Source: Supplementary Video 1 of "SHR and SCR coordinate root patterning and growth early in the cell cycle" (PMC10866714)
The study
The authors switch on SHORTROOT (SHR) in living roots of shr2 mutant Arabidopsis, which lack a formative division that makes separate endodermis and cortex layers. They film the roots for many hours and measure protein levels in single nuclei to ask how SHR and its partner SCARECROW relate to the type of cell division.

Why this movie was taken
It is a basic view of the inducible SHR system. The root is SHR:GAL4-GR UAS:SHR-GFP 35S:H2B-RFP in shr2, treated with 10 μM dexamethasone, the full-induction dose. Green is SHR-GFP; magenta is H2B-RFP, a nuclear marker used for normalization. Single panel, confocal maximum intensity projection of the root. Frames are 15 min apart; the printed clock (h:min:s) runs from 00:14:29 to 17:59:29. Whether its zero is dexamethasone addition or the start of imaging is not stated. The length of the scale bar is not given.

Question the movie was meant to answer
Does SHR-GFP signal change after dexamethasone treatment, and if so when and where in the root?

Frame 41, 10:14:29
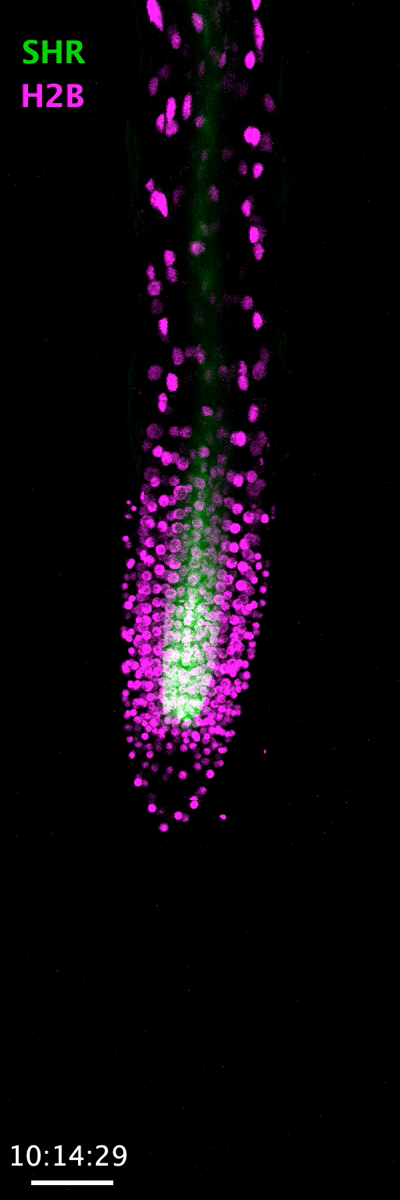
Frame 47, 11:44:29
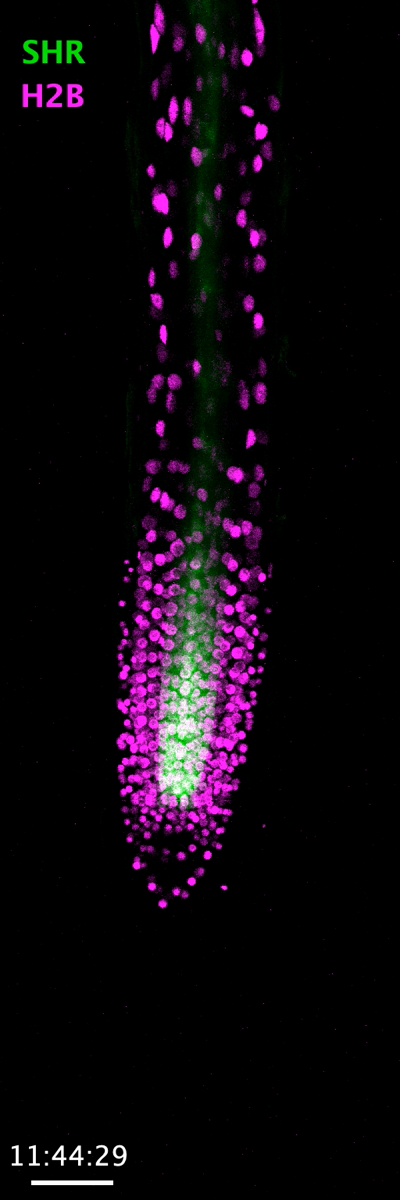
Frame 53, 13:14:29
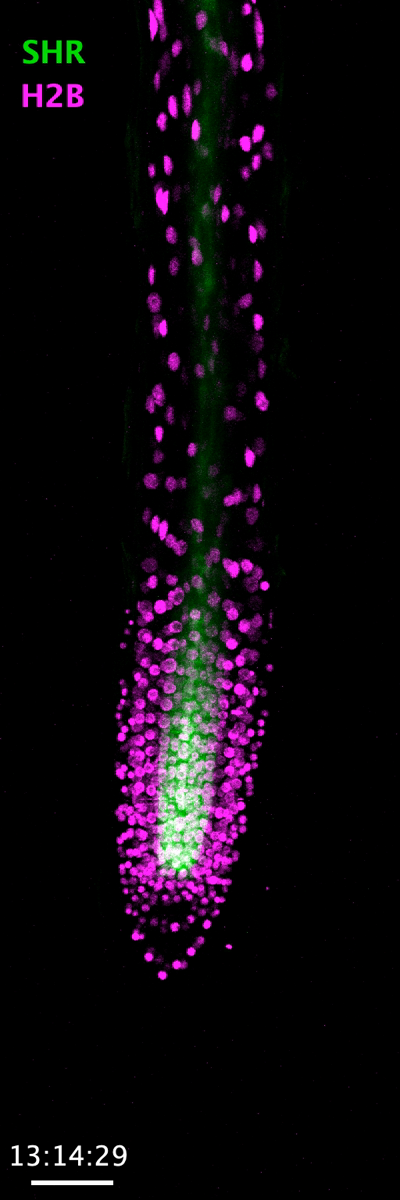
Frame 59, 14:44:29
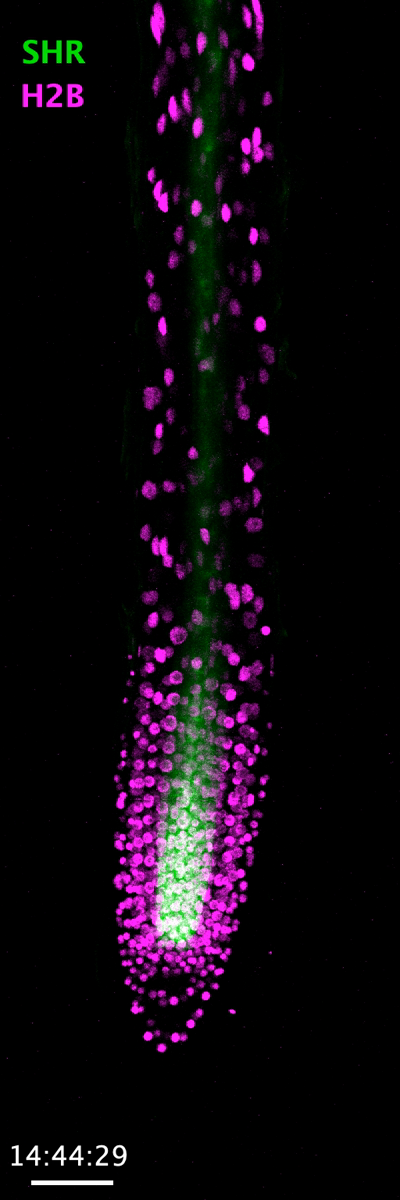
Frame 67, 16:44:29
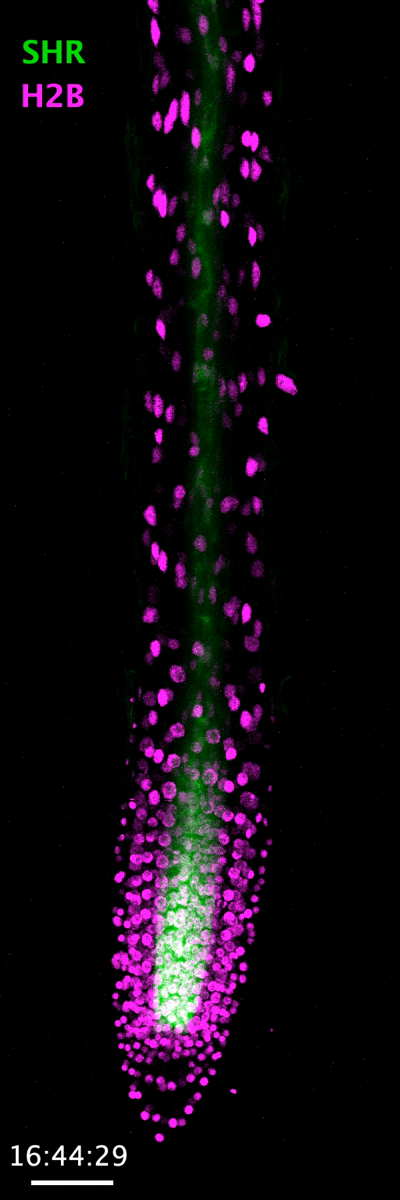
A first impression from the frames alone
Old, nearly stationary stele keeps gaining SHR-GFP after the young stele has levelled off. Seen: in close-ups at a fixed root level, the diffuse midline stripe is faint at 10:14 and more distinct from about 12:14 to 17:59, with fine longitudinal streaks by 15:14-17:14. Outer nuclei at this level hardly move late on. Earlier notes explain the weak shootward signal by dilution and by SHR carried from the meristem. Neither easily gives a late rise in cells that have almost stopped growing. Inference: mature stele may have slow SHR promoter activity, or slower SHR turnover, and approach its own later plateau. Autofluorescence from differentiating vessels and optical clearing are serious alternatives. In a maximum projection, movement of cells into this level could also contribute early in the interval.

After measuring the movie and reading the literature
Old root core keeps slowly brightening after induction
In two filmed roots, after the SHR gene is switched on, the core of the root that has already stopped growing keeps brightening for hours; the end of dilution by growth accounts for part of this, and whether old cells also raise their own supply is unsettled.

Two things could not be tested: no root lacking SHR-GFP was filmed, and no treatment separates synthesis from loss. Two tests came out partly against my first reading and are included below.

SHORTROOT is made in the central tissues of the root, and this line switches it on with dexamethasone. The reader noticed that the old core, already finished growing, still brightens late. That is real in this root: 11 of 11 blocks of non-growing stele rise, 1.70-fold together between about 10.5 and 17.5 h, while outer-tissue H2B stays at 1.03-fold. The tissue moves only 1-5 pixels. Midline H2B, the better optical control, is noisy (0.95-2.0) and leaves room for some clearing. A second root, Video 4, rises from 13.5 to 67 over six hours, though slice changes may contribute. The contrast with young stele is overstated: only its lowest part levels off, partly near saturation, while the upper meristem keeps climbing.

Is it SHR-GFP? Probably. Whole stele cells with sharp borders brighten in Video 4. In slices of the first root, midline nuclei stand out in 23 of 28 views at frames 66-72, covering only a few nuclei; earlier they do not (10 of 33, then 14 of 24, no better than shifted masks). Some autofluorescence therefore remains possible.

Why does it rise? Seen: stretching tissue mostly loses signal and stopped tissue gains it (median -1.5 against +2.4 units per hour). Adding back lengthwise dilution makes the medians similar, so the end of dilution explains part of the change. But the similarity hides opposite trends: net supply fell on stopping in all 7 older windows and rose in 10 of 11 younger ones. A constant supply is therefore not shown, and the reader's idea of mature-cell promoter activity or slow turnover remains open. Windows overlap, come from one root and use projected 8-bit values.

The source paper quantified only meristem cells and pooled stele values at 10-15 h. Figure 1c shows faint strands above the meristem without comment; Figure 2 and Extended Data Figure 5 stay at the tip. The review file says stele SHR-GFP remained three days after dexamethasone removal, for unclear reasons, which fits slow loss. SHR expression through most of the stele is established. Seven searches found no report of the late rise.

So the observation holds in two roots, is modest, and its cause is unresolved. Imaging without UAS:SHR-GFP, and cycloheximide or washout followed in mature stele, would decide.

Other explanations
1. Autofluorescence of maturing vessels or walls (main cause 0.1; some contribution 0.25). For: streaks, faint outer-wall green, no SHR-GFP-free control, no nuclear enrichment before about frame 66 (10 of 33 and 14 of 24). Against: whole-cell shapes in Video 4; late nuclear enrichment 23 of 28.
2. Clearing, focus or gain drift (main cause in Video 1 0.05). For: midline H2B 1.36x, interval 0.95-2.0. Against: outer H2B 1.03x; rows 270-330 midline H2B without a trend while green doubles. In Videos 2 and 4 jumps (between Video 2 frames 55 and 59; Video 4 frame 59) probably reflect slice choice, so their fold changes are not reliable.
3. Cells carried into the level (under 0.03 for rows 100-300 after frame 41). Against: 1-5 px drift; tracked tissue rises.
4. SHR moving shootward from the meristem (0.1). Not tested directly. Against: dim stretch between meristem and old stele (rows 330-430, frames 45-57).
5. Supply itself rises in mature cells, or dexamethasone acts there late (0.4 as a contribution). For: 10 of 11 younger windows, Video 4's delayed steep rise. Against: 0 of 7 older windows. Sideways growth ignored during elongation could mimic it.

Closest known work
Nearest opened: PMC10866714 (source; passages, figures and review file opened): same line, stele induction and multi-day stele perdurance. Left as new: a measured late gain in non-growing stele (2 roots) and the growth bookkeeping (1 root).
PMC3223184 (passages opened): SHR expressed through most of the stele, movement within stele non-directional; no late accumulation in passages read.
PMC9712719 (review, passages opened): SHR mRNA in stele; mRNA and protein also in hypocotyl and stem; no kinetics.
PMC4946880 (not opened, abstract only): SHR mobility.
PMC2948011 (not opened, abstract only): theory, growth alone can build a gradient.
PMC7923382 (not opened, abstract only): gibberellin gradient along the root, different molecule.
Seven searches returned no report of this late rise.

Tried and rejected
Constant supply as a full account: came out against in paired windows (0 of 7 and 10 of 11, opposite directions). Nuclear enrichment throughout the rise: came out against before frame 66. Video 1 nucleus-versus-cytoplasm: not discriminating (15 of 23 early, 25 of 48 late). Low-dex Video 5 as an autofluorescence control: meristem crop. Video 2 fold changes: jump between frames 55 and 59. Video 7: mature stele almost invisible. Cell drift, leak coefficient and duplicated frames as causes.

